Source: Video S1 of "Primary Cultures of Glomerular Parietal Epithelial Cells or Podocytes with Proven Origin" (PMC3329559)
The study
The authors use transgenic mice to tag one of two epithelial cell types of the kidney glomerulus, parietal epithelial cells or podocytes, grow cells out of isolated glomeruli, sort the tagged cells by FACS and characterise the cultures.

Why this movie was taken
To follow living parietal cells in culture after sorting. The cells come from PEC-rtTA/LC1/R26R mice, in which doxycycline permanently switches on beta-galactosidase in parietal cells; this tag is used for sorting and is not visible here. Single panel, greyscale phase contrast, 10x/0.30 objective, no fluorescence shown. The paper states one frame every 5 min for about 70 h, played at 15 frames per second (1 s = 75 min). The file has 855 frames but only about 428 look distinct, so the real step between distinct images is uncertain. No clock or scale bar is described. The culture medium for this film is not stated.

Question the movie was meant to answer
What do individual parietal cells look like in culture, and how do their shape and behaviour develop over time?

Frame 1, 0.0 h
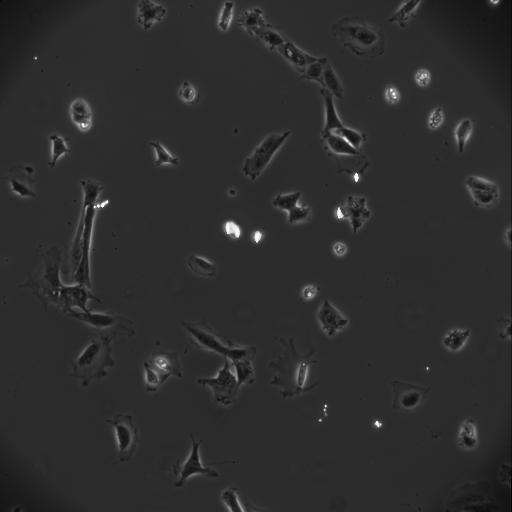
Parietal epithelial cells line the inside of Bowman's capsule, the cup around each glomerular capillary tuft. In the healthy kidney they form a flat, mostly quiescent sheet held by neighbours and a basement membrane; in glomerular injury they are known to activate, migrate, proliferate and deposit matrix. Here, sorted cells have lost the capsule and most of their neighbours, so the film asks what shape and behaviour each adopts when it must build its own adhesions. The genetic tag is invisible, so identity rests on the sort; phase contrast shows only differences in optical thickness.

At the start the culture is sparse and subconfluent, and the cells are attached but far from uniform. Several have spread a thin, ragged lamella around a thicker central body, which implies actin-driven protrusion and adhesion to the substrate. Others are compact, angular or spindle-shaped, and two very elongated cells lie side by side above a spread group. A few cells touch in chains or small clusters, though one frame cannot show whether these are sisters, chance encounters or true junctions. Small, rounded, bright cells are probably weakly attached, preparing to divide or dying. Most cells have free edges and open space, so contact should restrain them little.

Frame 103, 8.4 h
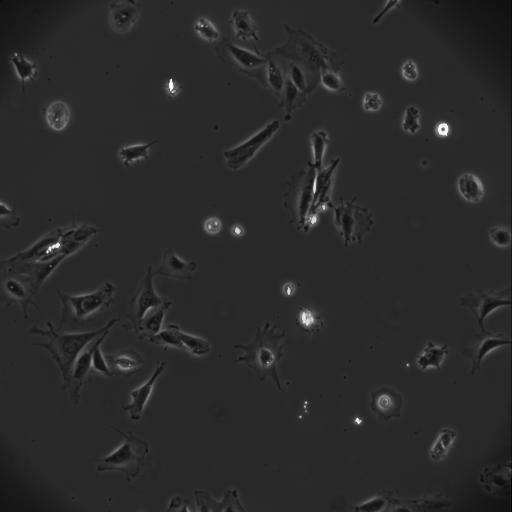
The parietal cells now show themselves to be motile and already able to divide, while some isolated cells barely travel relative to stationary debris. The upper chain breaks early; its remaining cells gather into a cluster with a broad, thin lamella, while cells below it elongate side by side. The long pair on the left shortens and turns, carrying attached debris. This implies repeated actin-driven protrusion, rear detachment and adhesion renewal, with contacts too loose to hold an epithelial sheet.

Two mitoses come early. A cell of the spread group beneath the long pair pulls in to a bright ring by 0.5 h, lengthens at 1.1 h and has become two respreading cells by 1.6 h. In the lower-central group, a ring at 0.7 h is elongated by 1.3 h and is followed by extra spread cells by 2.8 h, probably its daughters. By contrast, a ragged, spread cell rounds up between 4.2 and 5.6 h and stays bright and irregular, without daughters, which favours death. The two central rounded cells also never spread or divide; the larger loses brightness, so it is probably non-viable. The nearby fan-shaped cell keeps radiating spiky protrusions.

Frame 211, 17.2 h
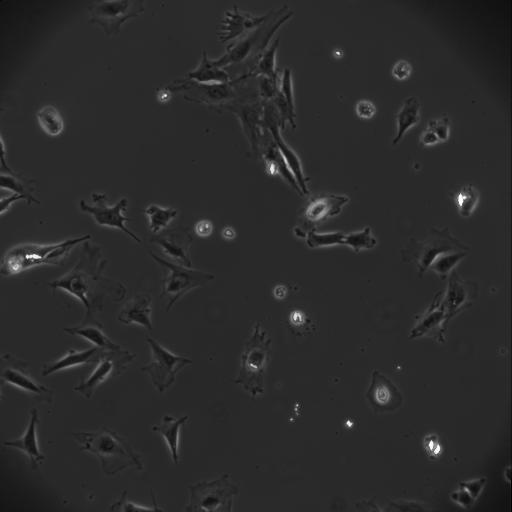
The parietal cells keep migrating, and a few clear mitoses show that they are proliferating. The ragged cell below the central group pulls free, wanders and spreads alone, then rounds into a bright ring at 15.7 h. By 17.2 h it has become two respreading cells joined by a narrow neck, which is mitosis with separation probably unfinished. The bright ring at upper right at 8.4 h likewise gives way to a small pair by 11.3 h; these probable daughters stay together and spread little. In the lower-left group, a spread cell retracts at 9.3 h, rounds by 9.7 h, splits at about 10 h and leaves two flat cells by 10.5 h. The bright oval beside it simply flattens as one cell, so brightness alone does not mean division. The group later disperses.

Meanwhile, the rod-shaped cell bridges the upper and central groups by 11.3 h, and they merge into a loose stream of spindles and broad lamellae. Contact therefore seems to align cells without stopping them. The irregular bright cell still yields no daughters, supporting death. Two rounded cells on the right turn granular and bright, possibly failing too.

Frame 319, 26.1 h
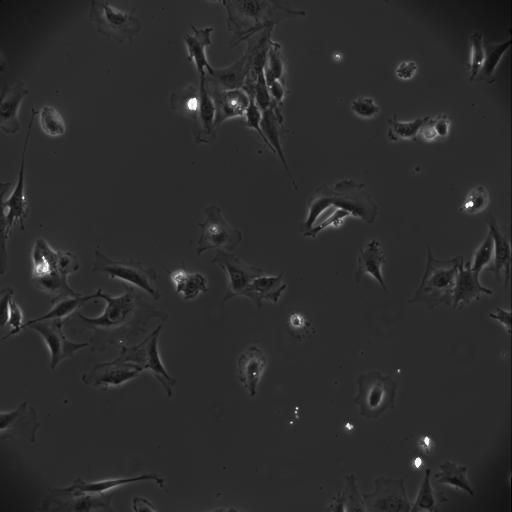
The parietal cells keep cycling between migration and division. The centrally placed oval cell stretches into a very long, thin spindle by 23.1 h, then retracts completely into a bright two-lobed body at 24.6 h. By 26.1 h two cells are respreading side by side, one with a broad fan lamella. This fits mitotic rounding and division within about 3 h, with adhesions dismantled and then rebuilt. The earlier necked pair separates by 18.7 h; one daughter travels away, while the other stays beside the oval cell.

The merger of the upper and central groups was temporary: the upper cells withdraw, leaving a thin trailing process, so their contacts remain reversible.

Migrating cells also meet the rounded, probably dead bodies. The larger central one is overrun and moves with a cell; the smaller vanishes as a cell bearing a bright inclusion spreads there. A third, farther down, is touched by the tip of the long spindle at 23.1 h, drawn along it by 23.8 h and gone once the spindle has retracted. That one probably stuck to the cell surface. Engulfment of the smaller body is plausible, but phase contrast cannot distinguish it from attachment. One rounded cell on the right flattens around a bright body, weakening my suggestion that it was failing.

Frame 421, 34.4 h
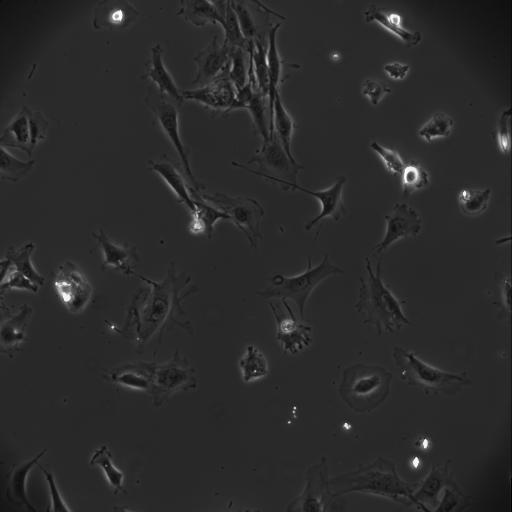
The parietal cells are still dispersing more than they assemble, and cells with a clear front seem to be the ones that travel. The four-cell patch on the right comes apart into single spread cells, and the left-hand group also loosens. In contrast, the fried-egg cell at lower right keeps an almost circular lamella and stays put, probably because protrusion pulls equally in all directions.

The upper cluster sends a spindle cell downward on a long process, which reaches the central group by 33.0 h and renews the earlier link. The two cells from the 24.6 h division elongate together, then separate by 31.6 h. One later trails a long tail, suggesting slow rear release. The other draws up against a compact neighbour, brightens into a ring at 33.1 h, flattens by 33.4 h and is a ring again at 34.4 h, with no daughters seen.

At the far left, another cell rounds at 31.6 h but respreads as one cell by 32.0 h, so it probably lost adhesion briefly rather than divided. The top-left cell stays compact and bright from 31.6 h without dividing, so delayed mitosis or death is possible. The larger dead body rides at its carrier's margin, favouring surface attachment over engulfment, and a ragged cell also picks up the irregular dead cell at about 31.3 h.

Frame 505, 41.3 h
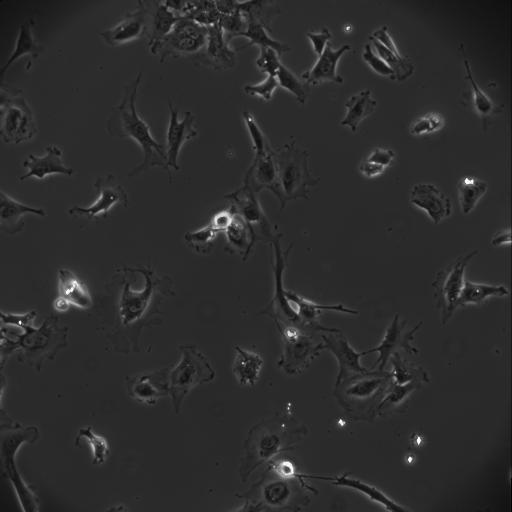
Division now picks up sharply: the parietal cells produce several mitoses in about 5 h, filling gaps. The spread cell above the lower-right fried-egg cell and the spread neighbour beside it both shrink into bright rings by 38.7 h and split at about 39.3 h. The first leaves two respreading daughters by 39.7 h; the second is followed by small cells beside the fried-egg cell, probably daughters. Their near synchrony may be chance. In the upper stream, a ring at 36.1 h is two-lobed by 36.7 h, and another is two-lobed at 38.0 h; both flatten. In the central group, a cell rounds by 39.2 h, is lobed by 39.5 h and flattens by 40.2 h, also probably dividing. A ring on the right from 39.7 h becomes a compact pair by 41.3 h.

The long-tailed cell contracts between 35.4 and 35.7 h, so its rear release was not simply slow. It stays compact beside the spread cell below for several hours, then extends long processes again. The fried-egg cell stays put but gains neighbours.

The top-left bright cell gives way to a flat, spread one without visible daughters, so my suggestion of death now looks wrong. New bright rings in the central group and among the bottom cells have no outcome yet.

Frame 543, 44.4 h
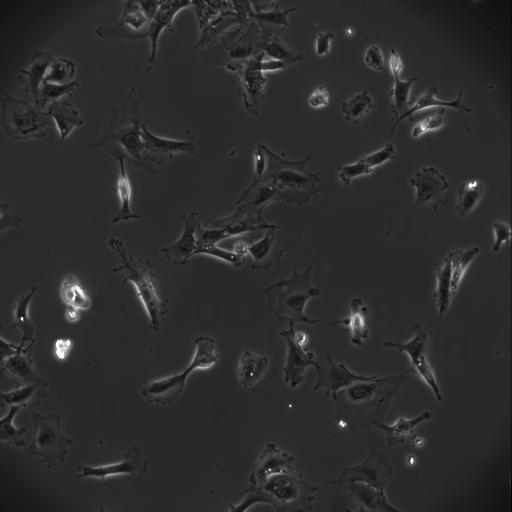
The parietal cells are in a burst of division: at least four complete mitosis in about 3 h, each rapidly. The bottom ring left open in my last note splits into two bright bodies by 41.8 h, so it was mitotic. Its broad, flat neighbour then narrows, rounds by 42.9 h, is two-lobed by 43.4 h and leaves two respreading cells. A ring in the central group likewise splits by 41.8 h and flattens, while one near the upper right yields two compact cells that move apart. Top-left and left-hand rings probably follow the same course, the latter still lobed and unresolved. Rounding to splitting takes roughly half an hour; respreading takes longer, since adhesions must be rebuilt.

Outside division, the wide-lamella cell left of centre breaks symmetry, becoming elongated with a ruffled end between 43.4 and 43.9 h, probably as protrusion concentrates at one edge. Neighbours leave the lower-right fried-egg cell, so its gain in contacts was temporary.

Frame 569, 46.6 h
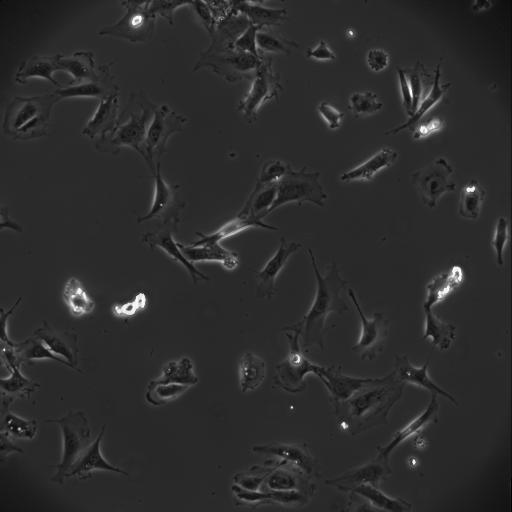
The parietal cells keep dividing, but not all complete it at the same pace. The dumbbell-shaped cell below centre pulls in to a bright ring by 44.8 h, is two-lobed by 45.2 h and leaves two respreading cells by 46.6 h. The lobed left-hand body left open earlier flattens by 45.5 h into what look like two cells side by side, so that division probably succeeded.

The cell left of centre is the exception. It detaches and rounds by 44.8 h, so its ruffled elongation at 43.9 h was probably pre-mitotic retraction rather than migratory polarity. It then lengthens and becomes necked but is still bright at 46.6 h, suggesting delayed mitosis or difficult cytokinesis; death is possible. On the right, one cell of an elongated pair contracts after 45.5 h, outcome unknown, while its partner remains spread.

Meanwhile, migration links the upper-left cells into a loose chain that reaches down toward the central group, though previous links proved reversible.

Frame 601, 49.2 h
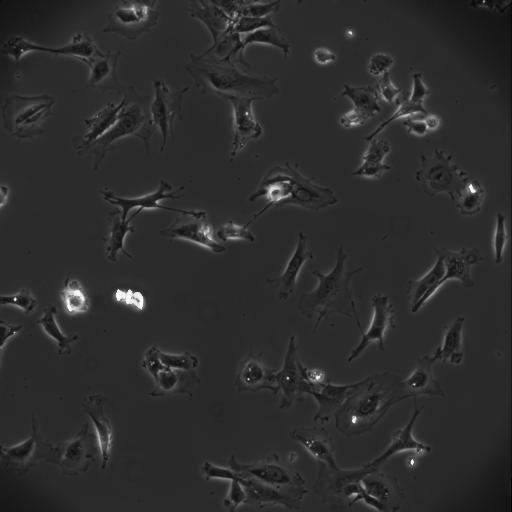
The parietal cells go on alternating migration with division, and the divisions remain fast. The bright spindle bridging the central group is still stretched out at 47.0 h, becomes a two-lobed body by 47.5 h, and leaves two respreading cells by 48.3 h; one then crawls off trailing a thin process. A bottom-right cell follows the same course, from bright ring at 48.3 h to compact, probable daughters at 49.2 h. The contracted right-hand cell also proves mitotic, opening into two elongated cells side by side, while its former partner moves away.

The bright cell left of centre, by contrast, keeps changing between elongated, lobed and ring-like forms without respreading for over 4 h. Its cortex probably still contracts, but normal mitosis now seems unlikely; failed cytokinesis or death with blebbing would fit better.

The upper-left chain breaks, so that link was temporary too. A bright ring appears in the central cluster at 49.2 h, outcome unknown.

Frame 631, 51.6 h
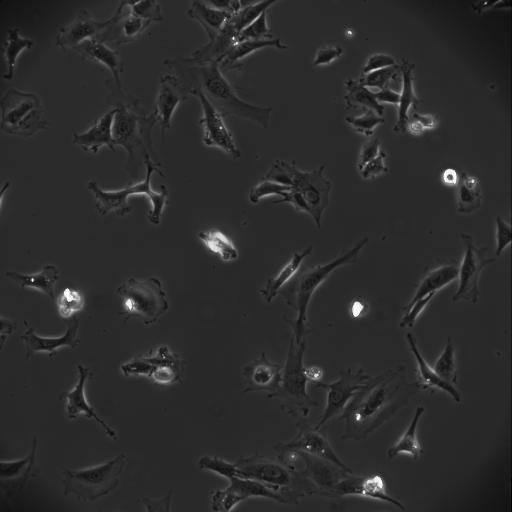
The parietal cells go on dividing, but one apparently leaves rounding without making two viable daughters. The bright cell left of centre stays lobed to 50.4 h, forms a ring by 50.8 h and by 51.2 h has flattened into a single spread cell with a bright body at its edge. I was too ready to suggest death: it can still rebuild adhesions. Mitotic slippage or failed cytokinesis would fit, and either could leave it with extra chromosomes. The bright remnant might be shed material or a dead sister, and the nuclei cannot be counted here.

By contrast, a cell in the upper-left pair rounds by 50.0 h, splits by 50.4 h and leaves respreading daughters by 51.2 h. In the central group, the cell that carries a dead body meets the small daughter left by the 48.3 h division; the two lie in a V at 50.2 h and contract together into one bright clump by 50.3 h. Its ring-like form to 51.2 h therefore holds at least two cells and is not a simple mitosis. New rounded cells on the right and at the bottom also lack outcomes.

Meanwhile, the broad cell right of centre narrows into a long spindle reaching the lower group, probably through polarised protrusion. The central cluster's ring lengthens at 49.5 h and flattens, but daughters are unclear.

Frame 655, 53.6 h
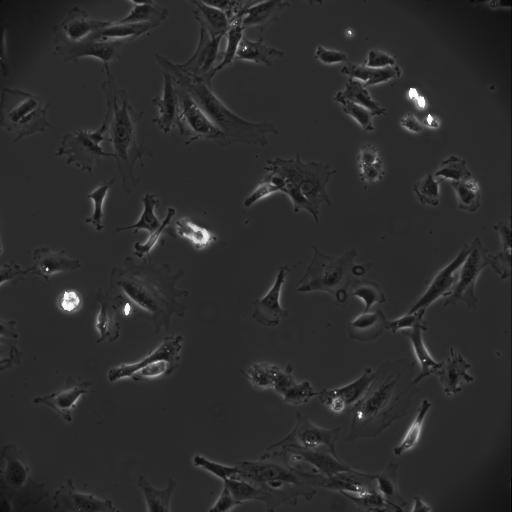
The parietal cells keep dividing, and several open cases now resolve as mitoses. The ring at far right splits by 52.0 h and leaves two spread cells beside its neighbour by 52.6 h. The bright cell right of centre passes through ring and lobed stages to two flattening cells by 53.0 h. The spread cell in the lower-central group retracts to a spiky outline at 52.3 h, rounds at 52.6 h, splits by 53.0 h and has two respreading daughters by 53.6 h. A thin thread still ties one to its right-hand neighbour, probably a retraction fibre. As that cell retracts, the long spindle above withdraws its processes and broadens, perhaps because contact is lost. An upper-right spindle has just split.

The presumed slippage cell spreads a wider lamella and leaves its bright remnant outside, so it remains viable. Two other bright bodies persist, and neither should be read as a delayed mitosis. The central clump of at least two cells switches between elongated and ring forms, probably as its members contract together. The left-hand one is the cell laden with bright debris from the start of the film, compact since about 34 h and probably failing. The bottom cell flattens, daughters unresolved.

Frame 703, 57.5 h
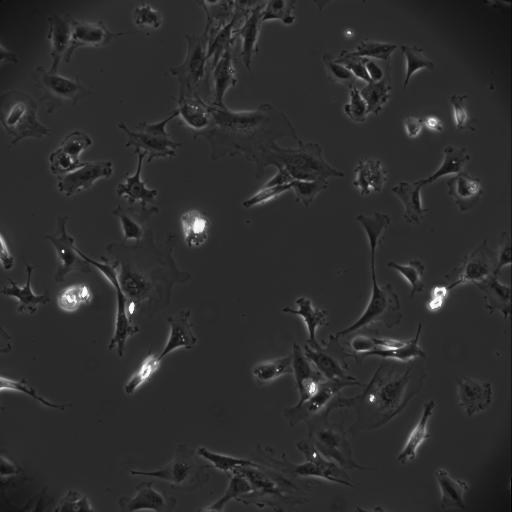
The parietal cells still cycle through division and migration. The upper-right pair flattens and separates, confirming that mitosis. At upper left, a cell rounds by 54.9 h, becomes lobed by 55.6 h and flattens into probable daughters by 57.5 h. A long spindle on the right, still stretched at 56.9 h, pulls in to a bright body by 57.2 h and is two-lobed by 57.5 h, probably splitting.

The persistently bright central clump puts out a thin granular fringe while a bright, ring-like body remains on top. One of its cells is probably trying to spread under another that stays contracted. The debris-laden cell on the left shows unequal, shifting lobes, one of them a separate bright body that comes and goes from its side; after some 20 h in a compact state this fits blebbing or attached dead material, not division. A lower-left ring lengthens, outcome open.

Meanwhile, small spindles line up end to end along the flat slippage cell, and a broad right-of-centre cell stretches into a thin shaft between two anchored ends, probably because its adhesions outlast its protrusion.

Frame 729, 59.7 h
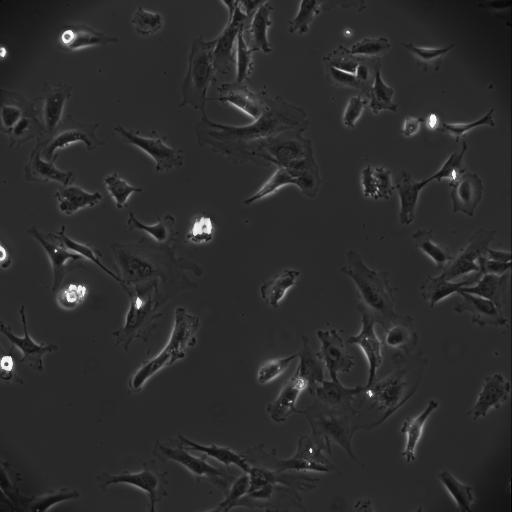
The parietal cells continue to make and break contacts quickly, while rounded cells meet different fates. The right-hand two-lobed body flattens by 57.9 to 58.3 h into elongated cells among its neighbours, which fits a completed mitosis. The lower-left ring also flattens by 58.6 h, but as a long body continuous with its neighbour, so daughters remain unproven.

The central bright clump withdraws its granular fringe by 59.3 h and turns compact again. Its cells have not rebuilt lasting adhesions, and mutual pulling or poor health could explain this equally well. The debris-laden cell on the left keeps changing its lobes without spreading.

The long-shafted cell thins at its far end, then pulls it in by 59.3 h and broadens, probably because that adhesion finally gave way under contractile tension. The spindle chain beside the slippage cell breaks by 58.3 h, and the upper spindle then extends a thin process back toward the lower cell. At top left and lower left, cells round into rings between 59.3 and 59.7 h, probably entering mitosis, outcomes unknown.

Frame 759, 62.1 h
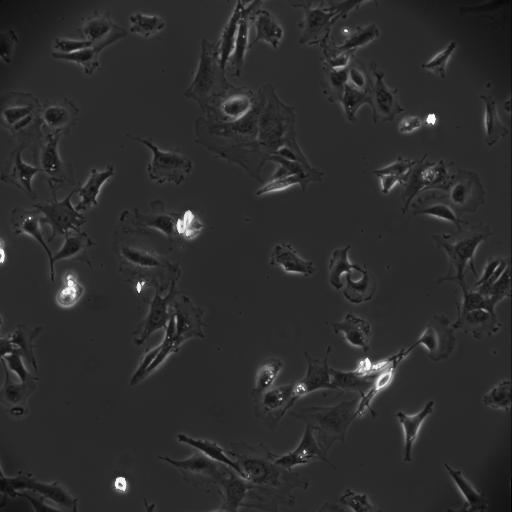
The parietal cells are still cycling quickly through mitosis. The broad cell right of centre, formerly the long-shafted one, retracts into a bright body with a trailing tail by 60.1 h, forms a ring at 60.5 h and is lobed at 60.9 h. Two flattening daughters follow at 61.3 h and are still touching at 62.1 h. Adhesion loss, cleavage and the start of respreading therefore fit within about 1.5 h. The top-left ring also splits and flattens into two cells side by side, and the ring at lower left gives way to spread cells, probably daughters. The long body left of centre now resolves into slender parallel cells, favouring the division I left unproven.

The spindle in the lower-central group retracts, rounds by 61.0 h and is two-lobed by 61.5 h, probably dividing, but its bright halves now overlap a contracting neighbour, so neither outcome is clear. A bottom-left cell has just rounded. The central clump shows two or three bright lobes, and by 62.1 h one part flattens as a thin granular sheet while the rest stays rounded, as expected if it holds several cells. The debris-laden cell on the left still does not spread.

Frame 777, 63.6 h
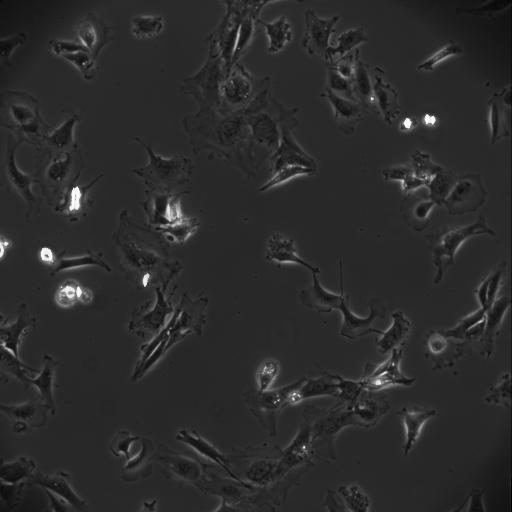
The parietal cells keep dividing, and newly separated daughters are quick to migrate. The bottom-left ring lengthens by 62.9 h, and two small respreading cells lie there by 63.6 h, confirming mitosis. At left, the star-shaped cell rounds beside its neighbour by 62.9 h, is lobed at 63.4 h and lengthens, probably in cleavage. The nearby cell with a long process pulls it in and rounds between 63.3 and 63.6 h, so adhesion release can take about 15 min; its outcome is open.

The daughters right of centre stretch apart and join two neighbours tip to tip, probably through exploratory processes.

The bright clump beside the slippage cell finally opens: its last rounded body at 62.8 h flattens by 63.3 h, and several angular sheets lie there by 63.6 h. At least part of it was therefore alive, so calling it failing was premature. The debris-laden cell on the left stays unequally lobed. At upper right, a granular cell contracts to a small bright body by 62.9 h, as it had at about 61 h before spreading again, so this is better read as repeated contraction than as death.

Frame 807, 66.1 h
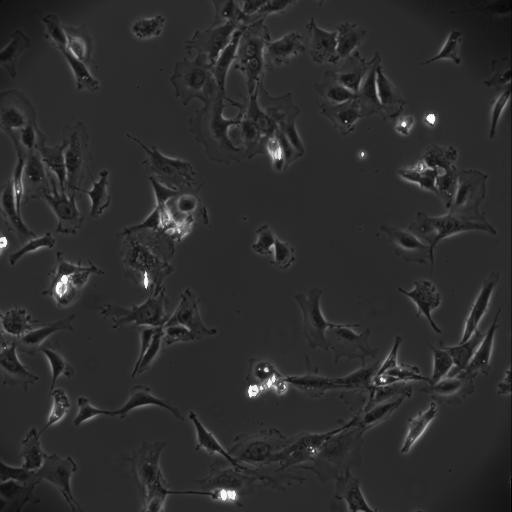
The parietal cells are still dividing, and division also severs links between neighbours. The granular central cell drops its contact with the tip-to-tip chain and is a bright ring by 64.0 h. It lengthens by 64.9 h and leaves two respreading daughters by 65.2 h, so the chain did not hold it. In the upper cluster, a flat cell forms a ring by 64.4 h, splits by 64.8 h and flattens into curved daughters; the edge spindle then rounds by 65.2 h, lengthens and begins flattening, probably as two cells.

Both rounded left-hand cells left open earlier respread from about 64.4 h, supporting mitosis. Beside the slippage cell, an oval cell with a clear nucleus spreads next to the angular cells that came from the bright clump. It may be one of the clump's cells or a daughter; lineage is uncertain. The debris-laden body stays bright as a migrating neighbour overlaps it.

In the lower-central group, a cell rounds into a ring by 65.7 h and is twice as long by 66.1 h, probably in cleavage; small bright bodies already lying beside it make the outline look fragmented. A bottom ring has just become two-lobed.

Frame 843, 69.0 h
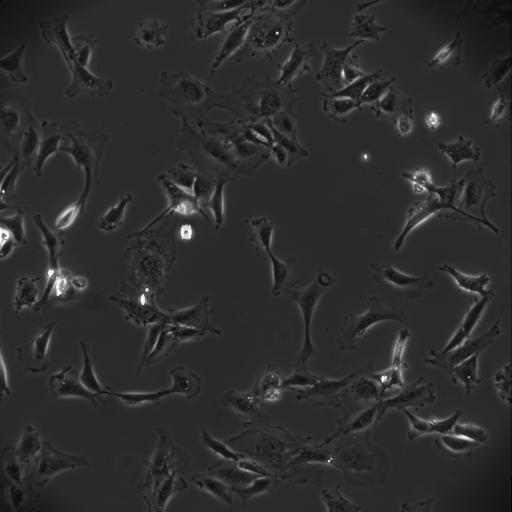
The parietal cells are still dividing at the end of the film, without settling into a sheet. The bottom two-lobed cell flattens by 66.6 h. The lower-right spindle is a ring at 66.6 h, lobed at 67.0 h and two respreading cells by 68.0 h, so adhesions are again dismantled and rebuilt within about 1.5 h. Among the angular cells beside the slippage cell, one is a ring at 66.4 h, two-lobed at 67.0 h and two bright bodies by 67.5 h, so this former clump still holds a cell that is probably dividing. A spindle just above it rounds by 67.5 h, lengthens at 68.0 h and spreads as probable daughters. Another bottom cell splits at 68.5 h. A granular cell beside the slippage cell has just rounded, outcome open.

In the lower-central group, the elongated cell parts by 66.2 h into two bodies of similar size; one flattens at once, while the other is harder to follow beside a round remnant. This favours mitosis over apoptosis. The debris-laden body on the left never respreads, favouring failure or death.

The central daughters stretch end to end toward a newly elongated neighbour, while the upper cluster flattens around gaps. Proliferation has raised density, but contacts remain loose and reversible, resembling an activated more than a quiescent state.

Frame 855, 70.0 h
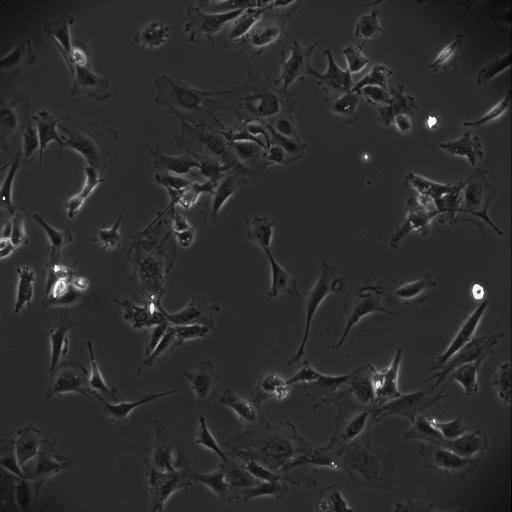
The parietal cells are still cycling through division and loose contact when the film ends. The granular cell beside the slippage cell, left open at 69.0 h, stays a ring to 69.3 h, splits by 69.5 h and leaves two small respreading cells by 70.0 h, so it was mitotic. A cell tethered to its curved left-hand neighbour follows the same course: two-lobed from 69.3 h, then flattening from 69.8 h, probably as daughters. At right, a spread cell retracts to a bright ring between 69.2 and 69.3 h, so it can release most adhesions in about 10 min; its outcome is unseen.

Links fail just as quickly. At lower left, the shaft between two cell bodies thins to a thread and parts by 70.0 h, probably under contractile tension, though late daughter separation is possible. The central spindle also leaves its end-to-end neighbours, so that chain was temporary. The lobed left-hand body remains unspread.

